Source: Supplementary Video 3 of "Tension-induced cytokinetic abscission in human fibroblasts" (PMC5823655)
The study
The authors collect mitotic hTERT-immortalized BJ human fibroblasts by shake-off, hold them in suspension in non-adhesive dishes for three hours, then re-plate them on different surfaces and follow how cytokinesis ends.

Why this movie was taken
It belongs to a comparison of surfaces: poly-L-lysine, soft fibronectin matrix (0.5 kPa) and stiff fibronectin matrix (64 kPa). This one is taken to be the soft matrix. Single panel, phase contrast, grey scale, no fluorescent marker, no drug stated. The clock printed in the frames runs from 04 (read as 4 s) to 8:34:04 (h:min:s), over 103 frames, so about 5 min apart. Scale bar 20 µm.

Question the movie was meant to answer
After three hours in suspension, what does a mitotic fibroblast do on this surface over about nine hours, in shape, movement and division, and when?

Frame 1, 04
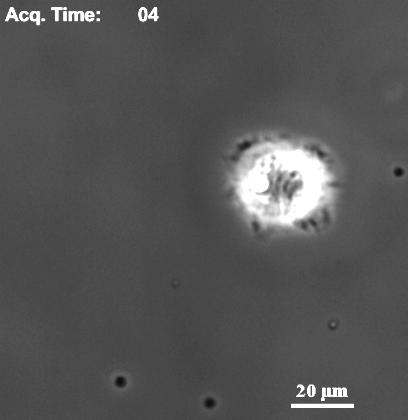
The subject is a human fibroblast collected in mitosis and returned to a surface, probably soft fibronectin matrix, after three hours without anchorage. Adherent fibroblasts normally round up for mitosis, separate their chromosomes, then cleave with an actomyosin ring. The daughters re-spread and pull apart, and ESCRT machinery cuts the last bridge. In other work on BJ fibroblasts, unanchored cells still draw in the furrow but stall before abscission, which needs integrin signalling through FAK and Src (PMC5058720). After three hours in suspension, re-plated daughters stayed joined by a septin-stabilized bridge for 6–9 h until tension broke it, a division called cytofission; a few cells instead became binucleate (PMC6702736). The experiment asks whether restored contact, on a surface offering little resistance to traction, lets the cell spread, move and finish dividing.

The cell is now rounded and barely spread: its thick body, roughly 30 µm across, is intensely phase-bright. An irregular fringe with dark patches surrounds it, probably blebs or the first thin protrusions testing the matrix; one frame cannot separate these. No cleavage furrow or pair of daughters is visible. Three hours is long enough for a normal mitosis to have passed anaphase, so roundness alone does not show that it is still in mitosis. It may already hold a narrow bridge, have reversed its furrow, or be dividing along the viewing axis. The dark central streaks could be chromosomes, nuclear edges or surface folds, and the halo hides the difference.

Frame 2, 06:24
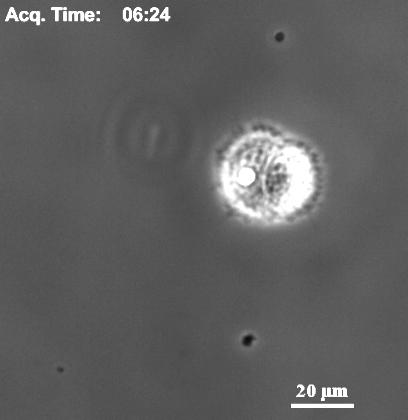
The cell is making closer, more even contact with the matrix, and it now looks like two daughters pressed together. The ragged fringe has become a nearly continuous, finely scalloped margin around the whole body. This probably reflects small actin-driven protrusions forming as fibronectin engages integrins, although small blebs could look similar. The overall footprint, about 35 µm, has not grown, so this is early attachment without net spreading.

A curved boundary crosses the body and meets a shallow notch at the margin. On one side the cytoplasm is less phase-bright and its granules are visible, suggesting that this half is thinner; the other half remains thick and rounded. The simplest reading is a furrow that ingressed during suspension, with the daughters still apposed and perhaps joined by a bridge. A membrane fold or the edge of a nucleus remains possible. The earlier central streaks lay in the same region, so the boundary probably predates this frame and sharper focus has revealed it.

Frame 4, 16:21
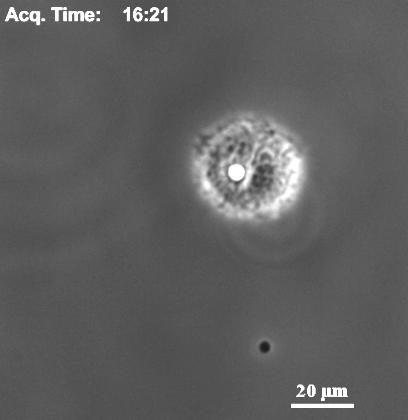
The cell is settling onto the matrix and flattening, mostly in the half that had stayed thick. Over ten minutes that half's phase-bright cap narrows to a thin rim, exposing granular cytoplasm, and the scalloped fringe blends into the cell body. The footprint grows only slightly, to roughly 36 µm, so this is still early spreading. Integrin-fibronectin contacts and actin assembly at the base are probably drawing the rounded cortex down, though a focus change could contribute. No leading edge has formed, and a shift of a few micrometres could be stage drift.

The central boundary persists, so it is a real structure rather than a passing ruffle. However, the outline is now almost evenly round and the notch has faded, which weakens my earlier reading of two apposed daughters. A partly regressed furrow, or a fold in a single, possibly binucleate cell, fits equally well. The dark granular patch beside the boundary could be a nucleus or clustered organelles. Neither separation nor further cleavage is visible.

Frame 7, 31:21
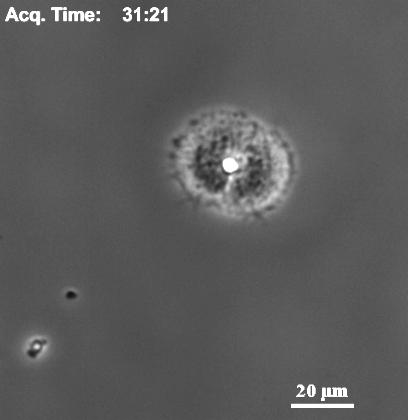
The cell has moved from settling to active spreading. Within five minutes of the last note it put out a ragged, phase-dark fringe beyond its thick body. By now a thin granular skirt surrounds most of the cell, and the bright halo has dimmed as the edge flattens. The footprint reaches about 41 by 36 µm, with most of the gain on one side. This suggests actin-driven lamellipodia or ruffles held by new integrin contacts, so restored anchorage supports early spreading even if the matrix is soft. There is no stable front or elongation, and the shift of a few micrometres does not establish migration.

Inside, the long boundary has shortened to a small cleft beside a refractile body, with dark granular zones on either side. They could be two nuclear regions, in a binucleate cell or in daughters still joined. The shortening favours a regressing furrow or a flattening fold, but flattening over a bridge could look the same. The refractile body may be a vesicle or attached debris; nothing identifies it as a midbody. The daughters, if there are two, have not separated.

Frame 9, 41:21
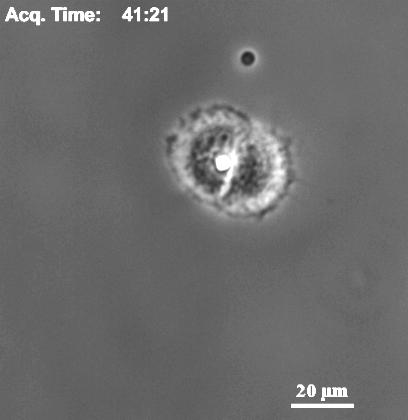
The cell is re-forming a sharp division between its two halves while its spreading pauses. The short cleft lengthens over both five-minute steps and now runs as a bright boundary across most of the thick central body, between two granular zones. A shallow indentation has returned where the boundary points toward the margin, so each half looks like its own lobe. This corrects my last note: the shortened cleft was not lasting furrow regression, and two apposed daughters, perhaps still bridged, again fit better than one binucleate cell. Cortical tension in each half, or renewed furrowing, could be deepening the groove; a focus change may sharpen it too. Neither a bridge nor separation is visible.

The refractile body now lies beside the boundary, over one half, which argues against a midbody within it. At the margin, the ragged fringe ruffles outward and then tightens into a crisp, dark-edged skirt, while the footprint stays near 40 µm. Protrusion and retraction are probably balanced, with no front or clear migration.

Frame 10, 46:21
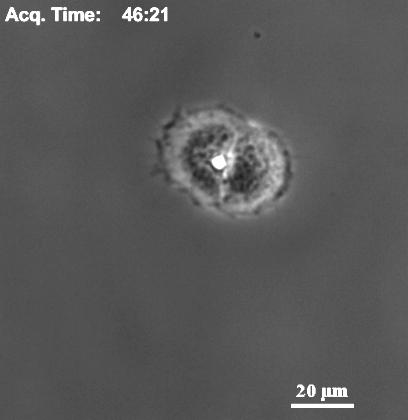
The two halves are flattening further, and one has resumed spreading outward, away from the boundary between them. That half's margin advances about 4 µm in five minutes and bears short, dark spikes, while the opposite margin barely moves. The footprint lengthens to roughly 44 µm across the boundary. Actin-driven filopodia or small ruffles are probably finding new integrin contacts there, ending the brief pause. The phase-bright rim of the other half has dimmed, consistent with thinning, although the whole image is also slightly darker.

The boundary becomes a thinner, less bright line but now reaches closer to the margin at one end, still dividing the two granular zones. This supports two apposed daughters: the groove is probably growing shallower as both bodies flatten, with their membranes still pressed together. A fold in a binucleate cell is less likely but not excluded. One-sided spreading could begin to pull on a bridge, but no gap, bridge or abscission is visible.

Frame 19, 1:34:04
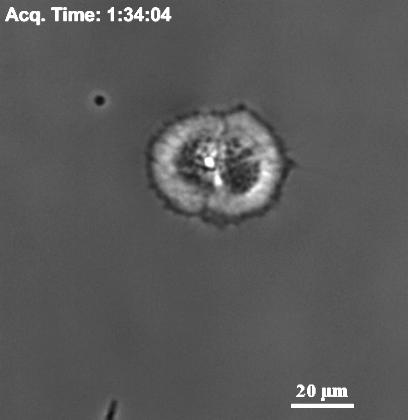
The two halves spread a little further, then stall as a compact pair, pressed together and still not pulling apart. Over about 48 minutes each half develops a broad, phase-bright zone around its granular centre. The footprint reaches roughly 46 µm by 1:11 and then holds or shrinks slightly, while the ruffled edge becomes a smoother, dark margin with small spikes. Protrusion is probably balanced by cortical tension; a soft matrix giving little traction would fit, but this movie alone cannot show that.

The seam now meets the margin at both ends, each with a small notch, making two apposed daughters more likely than one folded binucleate cell. The refractile body breaks into a cluster around 1:19 and then dims, suggesting vesicles or debris at the seam rather than a midbody. Late in the interval, one daughter forms a pointed corner trailing a faint fibre, with straight streaks inside pointing toward it. These could be actin bundles or folds under local tension, the first hint of outward pull. No gap, bridge or abscission is visible.

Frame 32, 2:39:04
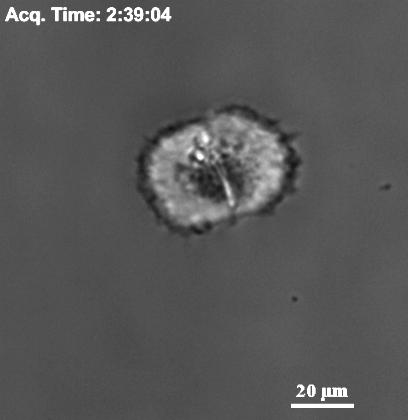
The two apposed daughters have resumed slow spreading and turn together as a pair, but they still do not pull apart. Over 65 minutes the footprint lengthens from about 46 to 52 µm, and the dark margin widens and grows more spikes. Filopodia and small ruffles are probably winning slightly over cortical tension on both outer sides. The pointed corner was gone within ten minutes, so the local pull I suggested there was not sustained.

The seam swings by roughly 30°, mostly after 1:54, as one daughter shifts along the other. Unequal traction at their outer edges could turn a pair held by adhesion or a remaining bridge; neither daughter is clearly migrating away. The seam also becomes a straight, bright line reaching almost to one margin, with the granular centres close on either side. This favours two membranes pressed together over a fold. The refractile granules move toward the seam's other end, as vesicles might. No gap or abscission is visible.

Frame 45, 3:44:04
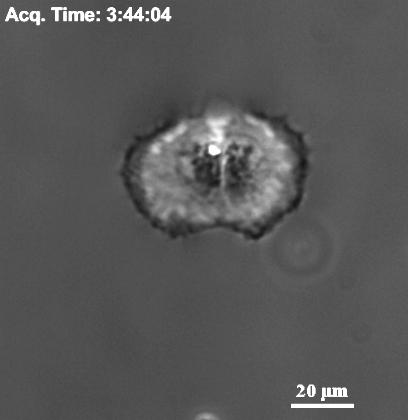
The two apposed daughters are now stretching in opposite directions, still without separating. Their joint footprint lengthens across the seam from about 52 to 59 µm. The pair's turning reverses: the seam swings back by about 25° between 2:39 and 3:39, undoing most of the earlier rotation, and stays nearly perpendicular to the long axis. Opposed traction from the two spiky outer margins would hold the pair aligned this way, and a changed balance between them could swing it back. By 3:44 the edge at one end of the seam has become a smooth, inward arc between two spiked corners, probably cortical tension pulling between adhesion sites on each daughter.

The other end of the seam behaves differently. From about 2:54 a small pale bump interrupts the crisp dark margin there, and between 3:24 and 3:34 a thick, phase-bright wedge appears. By 3:39–3:44 a low, smooth bulge, without spikes or ruffles, rises beyond the wedge. The margin where the daughters meet is probably poorly attached, so cytoplasm or membrane may be heaping up or starting to bleb. The refractile granules have gathered into one bright body that ends up on the seam, though its earlier position off it still argues against a midbody.

The seam thins and dims at the same time and fades near the arc. Flattening or a focus shift could explain this, but so could partial furrow regression, so a binucleate outcome remains possible. No gap or abscission is visible.

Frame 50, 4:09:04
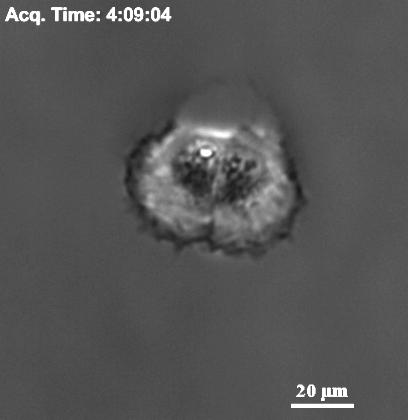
The pair has pushed out its first broad, smooth protrusion, along the seam rather than across it. The low bulge beyond the wedge widens from 3:49 to 3:59 into an organelle-free fan, reaching about 15 µm beyond the granular body by 4:09. Branched actin could be pushing a thin lamella, or internal pressure could be inflating membrane detached from its cortex as a large bleb. The rounded, spike-free outline, much fainter than the dark ruffled margin elsewhere on the pair, suits a bleb. Yet ordinary blebs stop growing after 10–30 s and retract over 1–2 min (PMC4632591), whereas this one grows over tens of minutes, so its nature is open. The wedge narrows into a bright band at the fan's base, so it was probably the thick root of this protrusion.

The fan spans both halves. One faint dark line sets off a narrow part of it on one daughter's side, but it does not line up with the seam. The halves may be sharing cytoplasm and acting as one polarized cell, which would favour partial furrow regression, but one daughter could be extending over the other. At the opposite end, ruffles fill the inward arc, yet a notch and a dark line reach the margin by 4:09, so a division persists there. Stretching across the seam has stopped near 57 µm. There is no separation, and the body has barely moved behind the new front.

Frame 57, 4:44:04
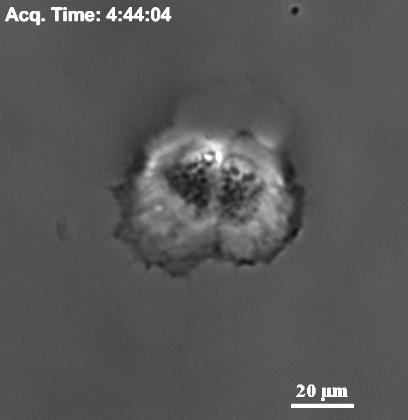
The two halves are again behaving as separate daughters, and the shared-looking fan has stopped growing. The fan stays about 15 µm long, but its bright base splits into two segments by 4:14. From 4:34 a dark, ruffled margin appears between them, leaving a broad lobe and a smaller one. This weakens my earlier suggestion of a single polarized cell, although the split lies slightly to one side of the seam. The fan has lasted far longer than ordinary short-lived blebs, yet its smooth, stalled edge is unlike the pair's ruffling margins, so neither a lamella nor an unusual bleb is favoured.

The spiky outer margins resume pulling: the footprint widens from about 57 to 61 µm, mostly on one daughter, and the edge opposite the fan advances several micrometres. Streaks running outward from the seam, clearest around 4:34–4:39, are probably actin bundles or membrane folds under tension. Meanwhile the seam sharpens between the granular centres, then blurs, perhaps with focus, but still leads to a notch. This argues against steady furrow regression, yet no gap, bridge or abscission is visible.

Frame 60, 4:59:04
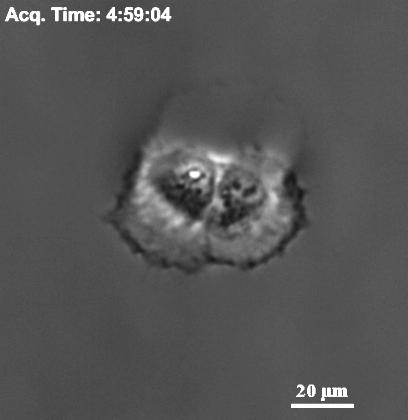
The two daughters are broadening the stalled fan into one wide, continuous front while their bodies flatten behind it. The fan's tip hardly advances, but its base widens from about 36 to 45 µm and recedes, bringing the fan to roughly 19 µm long. The granular centres also shift about 3 µm away from the fan. The organelle-free sheet may be gaining area as the thick bodies thin and contract at its root, more than by pushing its tip; a stuck lamella drawn out from its base and a bleb still filling would both look like this. The dark margin dividing the fan fades after fine streaks appear there around 4:54, so the split I used against a shared front was transient.

The seam sharpens between the centres and continues as a fine dark line to the now shallower rear notch, which still favours two apposed daughters. Each centre gains a rounded outline, and the dark bodies inside one could be nucleoli in a flattening nucleus. The refractile body moves about 4 µm off the seam into one daughter, behaving like a vesicle. No gap, bridge or abscission is visible.

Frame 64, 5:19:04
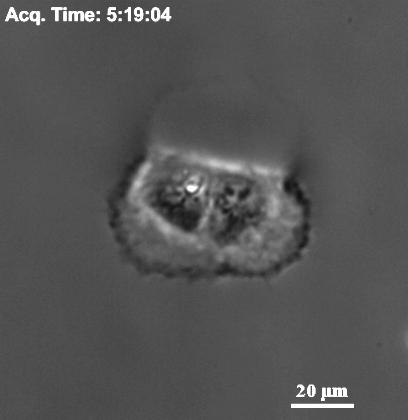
The pair is creeping away from its fan, so the fan is not yet working as a front that pulls the bodies forward. Over 20 minutes the granular centres and refractile body move about 4 µm toward the rear, and the rear margin advances 2–3 µm, while the fan's tip stays almost fixed. The fan therefore lengthens to roughly 24 µm mainly because its root recedes.

That root becomes one straight, phase-bright band across both halves. It probably marks the step from thick body to organelle-free sheet, perhaps tightened by a transverse actomyosin bundle. The blurred flanks could mean the fan is partly lifted off the matrix, so a broad bleb remains possible.

Elsewhere, the spiky corner rounds off after a brief ruffle, and the width barely changes. The seam shows as an oblique bright line between the centres around 5:09–5:14, then softens. Its rear extension fades and the notch nearly flattens, which weakens the evidence for full-length separation and keeps a partly regressed furrow possible. No gap, bridge or abscission is visible.

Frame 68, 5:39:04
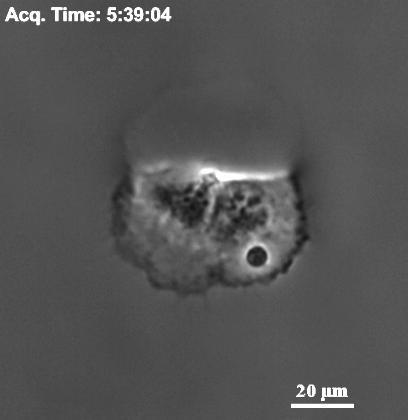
The two daughters keep creeping away from the fan, mainly on one side, and the division between them becomes clearer at both ends. One half's fan root recedes about 6 µm, and the fan's flank beside it spreads outward. The other half's root recedes only 1–2 µm and becomes intensely bright, perhaps a thick edge under tension. This step in the root lies at the seam. At the rear, both margins ruffle forward by 3–6 µm and the notch deepens again, so its earlier flattening was temporary and two apposed daughters are favoured again. Pointed outer corners widen the pair to about 69 µm, then retract to 62 µm, so the outward pull is not sustained.

A round body about 6 µm across drifts in, lands on one daughter's edge, then moves inward at up to about 1 µm/min. It is probably debris or a cell fragment carried by retrograde actin flow; nothing shows engulfment. The refractile body returns to the seam's end. No gap, bridge or abscission is visible.

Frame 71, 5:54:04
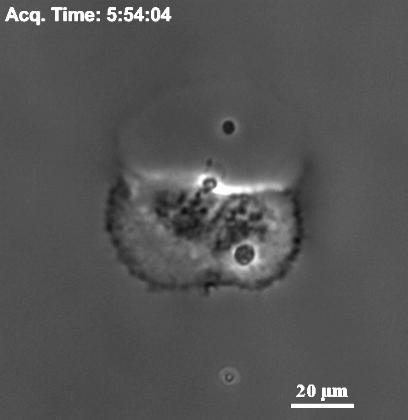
The two daughters keep sliding their contents away from the fan, but the rear margin has stopped making room. The granular centres and the bright fan root recede about 3–4 µm, now on both sides of the seam, while the fan's faint tip stays nearly fixed. The rear edge smooths into a shallow curve with little net advance, and an outer spike seen around 5:44 is gone by 5:54. Cortical tension is probably balancing protrusion there, while contraction at the root compacts the bodies.

The seam tilts into an oblique line between the centres, suggesting that they are sliding or turning against each other. The rear notch becomes shallow again, with a small spike, so the division there remains uncertain.

The round body's inward movement slows to about 0.3 µm/min beside the granular centre, as expected if retrograde flow weakens away from the margin. Its interior now looks mottled, but engulfment is not established. A smaller dark body newly over the fan is probably drifting debris. No gap, bridge or abscission is visible.

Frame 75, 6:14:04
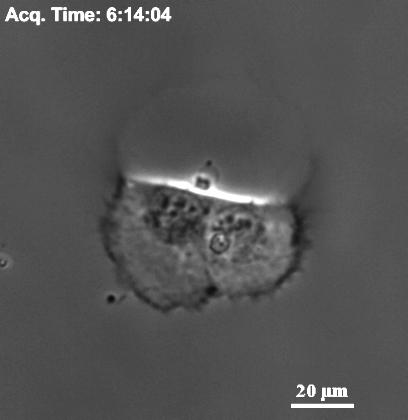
The two daughters resume moving away from the fan, and the boundary between them extends clearly to the rear again. One daughter's rear margin advances about 7 µm and the other's about 3 µm, probably by actin-driven ruffling, so the stall in my last note was only a pause. The fan root recedes 2–4 µm and loses its step, becoming one taut, bright edge across both halves. This suggests tension along the whole root, while the fan's faint tip stays fixed.

Behind the granular centres, a fine dark line now leads to a dark spot at the deepened notch. This again favours apposed daughters over full furrow regression, although a local connection could remain.

The round body moves about 9 µm toward the seam and loses its halo mainly between 6:04 and 6:09. Engulfment or a change in height or focus could explain that. The refractile body stays nearly fixed as the root recedes past it, perhaps tethered there. No gap, bridge or abscission is visible.

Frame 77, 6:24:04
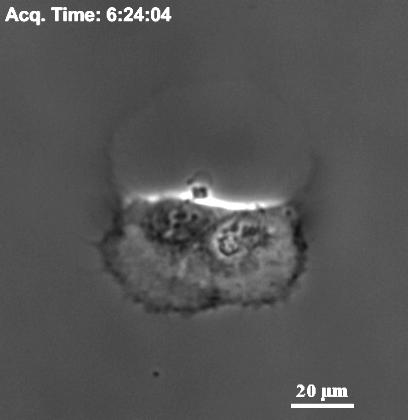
One daughter is contracting behind its fan while its rear margin makes little lasting advance, so its thick body becomes more compact. Its outer fan root recedes about 6 µm and the adjoining fan flank widens by roughly 3 µm, but the other daughter's root moves only about 1 µm. Uneven actomyosin tension along the root could produce this pivot. At the rear, a pointed corner appears at 6:19 and rounds off by 6:24, another pull that is not sustained.

The rear notch fills in by about 3 µm, and the fine line leading to it breaks up into mottled cytoplasm. Ruffling from both daughters could cover the boundary, as it has before, so this does not establish fusion.

The refractile body now moves back with the root, consistent with attachment there rather than to a fixed point. The round body's shift toward the seam reverses: it moves about 3 µm into one granular centre, loses its smooth outline and lies within a bright halo. Uptake is possible but unproven. No gap, bridge or abscission is visible.

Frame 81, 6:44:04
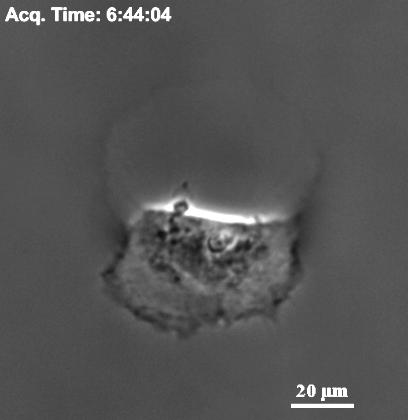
The pair is drawing its contents away from the fan while both rear margins ruffle forward again. The fan root recedes about 3–4 µm, and the rear edge advances roughly 8 µm on one daughter and 4–5 µm on the other. The fan's tip stays fixed, so the sheet now reaches about 40 µm. The flanks curve inward between fan and outer corners by 6:39, probably cortical tension pulling between adhesion sites.

The two granular centres are losing their separate outlines. Dark granules spread rearward and fill the gap between them by 6:44, with no clear seam across it. Mixed cytoplasm would favour partial furrow regression, but overlapping daughters or refocusing could look the same. The rear notch darkens at 6:39 and remains, so full fusion is not shown.

The refractile body slides about 6 µm along the root, so it is not firmly anchored at one point there. The round body loses much of its halo and stays with its granular centre; uptake remains unproven. No gap, bridge or abscission is visible.

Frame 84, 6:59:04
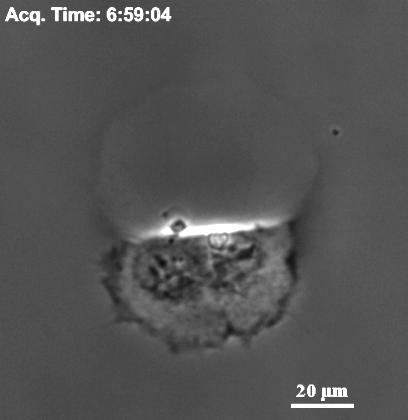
The two daughters are pivoting as their contents move away from the fan, and their separate granular centres have reappeared. On one daughter the outer fan root recedes about 9 µm, first by rounding off its corner at 6:49, while the far end of the other daughter's root moves only about 1 µm. Actomyosin tension is probably contracting one side while adhesions hold the other. The rear margins ruffle forward by about 5–8 µm and the fan's tip stays fixed, so the pair keeps creeping rearward with little change in width.

By 6:54 the centres are again distinct, and by 6:59 a short bright line lies between them, so the filled gap in my last note was not lasting mixing. A fine line meets the rear notch at 6:49 and the notch persists, favouring apposed daughters, although a local connection remains possible.

The refractile body moves with the root. The root closes on the nearly stationary round body, which turns phase-bright and two-lobed; vacuole formation or refocusing could explain that. No gap, bridge or abscission is visible.

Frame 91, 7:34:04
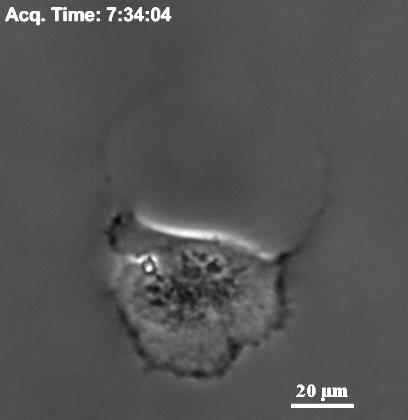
The pair is pivoting toward a front-and-rear order as one daughter slides along the fan root past the other, not pulling apart. Its granular centre moves about 8 µm along the root. From about 7:04 a dark, ruffled corner, and then an organelle-free lobe behind it, grows at the far end of the root, beside its sibling. From about 7:09–7:19 a bright line runs inward from the outer margin between this lobe and the sibling's body. The lobe therefore probably belongs to the sliding daughter, which would have extended along the whole root. The root tilts by about 20°: the lobe end advances roughly 7 µm while the other recedes about 10 µm, briefly breaking into short bright segments at 7:29. New adhesion at the lobe and contraction opposite would produce this turn. The sibling's rear advances about 8 µm, leaving a deep step at the notch.

The granular centres approach each other by several micrometres. A bright line still separates them around 7:14, but granules fill the gap by 7:34. Overlap or partial furrow regression could explain this; similar filling reversed before.

The refractile body leaves the root and ends at the inner tip of the new bright line, so it is still beside the boundary. The two-lobed body vanishes by 7:04, when a similar-sized sphere appears over the fan and drifts away. If they are the same object, it was never stably engulfed, which weakens the uptake I considered. No abscission is visible.

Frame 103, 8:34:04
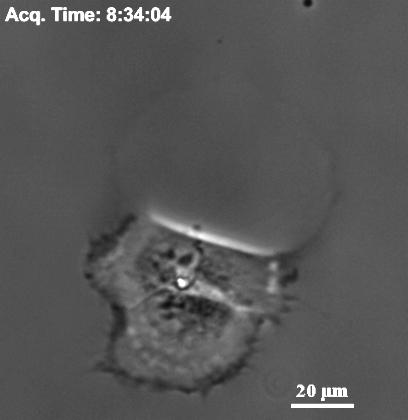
The two daughters have turned into a front-and-rear pair with a clear boundary, yet they still have not moved apart. A short bright seam appears beside the notch by 7:44–7:54. By 8:04 it lengthens between the granular centres toward the bright line from the opposite margin, and by 8:34 it runs nearly margin to margin between indentations on both sides. The granule filling was therefore temporary again, favouring overlap over lasting furrow regression. The seam now lies almost parallel to the fan root, so the fan borders mainly one daughter; that daughter's centre has slid about 8 µm further along the root, and unequal adhesion and contraction probably turned the pair.

The lobe lies on the fan-side daughter's side of the seam and widens about 7 µm farther out, while the other's rear advances about 4 µm. At the fan-side daughter's opposite edge a row of short bright bars appears from about 7:59 and persists, probably folds under tension. The root straightens, also consistent with tension, while the fan stays put.

The refractile body moves about 12 µm, over the fan-side daughter's centre and then back to the seam, where a bright wedge broadens by 8:34. Raised membrane or an early gap could explain the wedge; in the study's other fibronectin-matrix movie a bright slit opened in the seam before the daughters parted. The body's wandering argues against a midbody. The movie ends, after more than eight hours of spreading, without visible separation; abscission remains undetermined because phase contrast cannot exclude a hidden bridge.

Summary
Mitotic fibroblasts returned to fibronectin probably re-engage integrins, and actin protrusion then spreads daughters that normally pull apart. In other work, BJ cells re-plated after three hours in suspension stay joined by a septin-stabilized bridge for 6–9 h until traction breaks it (PMC6702736). Here the rounded body, about 30 µm across at 04, settles by 16:21 and ruffles outward by 31:21. A seam between two granular halves, hinted at by 6:24, is clear by 41:21–46:21; two apposed daughters fit it best. The pair turns by roughly 25° and then back again while opposed stretching reaches about 59 µm by 3:44 without parting them.

A smooth bulge rises at one end of the seam by 3:39–3:44 and becomes an organelle-free fan by 4:09. Its tip then stays fixed while, between 4:44 and 8:34, the pair creeps 35–40 µm the other way, roughly 10 µm/h, behind spiky, ruffling margins. The seam repeatedly blurs and returns. After about 7:00 one daughter slides about 16 µm along the fan's base past its sibling, and by 8:34 the seam lies nearly parallel to that base, with one daughter behind the other. Lamella and giant bleb both remain possible for the fan.

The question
The movie answers this partly. Shape and movement are clear: the cell attaches and spreads within the first hour (04 to 46:21), widens slowly over hours, then the pair creeps and turns (4:44, 6:14, 8:34). Division is less clear. No furrow is seen forming from a single round cell, so cleavage probably began in suspension, as BJ cells do in other work (PMC5058720). The seam at 46:21 and 8:34 favours two daughters, but they never visibly separate, and phase contrast cannot reveal a thin bridge or exclude a binucleate cell. The result suits delayed cytokinesis, perhaps awaiting cytofission.

The companion movies help. On the other fibronectin matrix, stiff if file order is right, a bright slit opens in the seam by about 2:16 and the daughters are largely apart by 3:46, as spindle-shaped or branched cells. On rigid fibronectin-coated plastic the bodies part between about 7:05 and 7:30. On poly-L-lysine the cells stay rounded for nearly ten hours. So contact with this surface allows spreading, but separation is later here than in either other fibronectin movie. With a single pair followed in each fibronectin movie and the surface inferred, softness cannot be named as the cause.

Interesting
1. The fan grows from roughly 36 µm wide at 4:44 to about 70 µm by 6:59, then changes little, while the cell leaves its tip behind. Its rim is far fainter than the ruffled margins, and neither other fibronectin movie shows such a fan. It could be a thin, stuck sheet or a fluid-filled bleb. A tall dome would hold several times the starting cell's volume. At 7:04 a sphere over the fan looks as sharply focused as a similar one resting on the cell earlier, which is weak evidence against a tall dome. It also outlasts ordinary blebs, which retract within minutes (PMC4632591). Confidence in the growth is high, in its nature low. Test with membrane and F-actin labels, z-stacks and osmotic shifts.

2. The daughters creep and pivot together instead of separating, and one slides along the fan's base. A bridge or cell–cell adhesion could couple them. Confidence in the joint motion is high, in the cause low. Test with tubulin, septin-7 and CHMP4B labels, photobleaching across the seam, laser cutting of any bridge, and cadherin blocking.

3. The seam disappears and returns, clearest at the end (7:34 to 8:34), when its inner and outer segments join into one line. Overlapping membranes are more likely than repeated furrow regression; confidence is moderate. Test with a membrane marker, a nuclear label and confocal stacks.

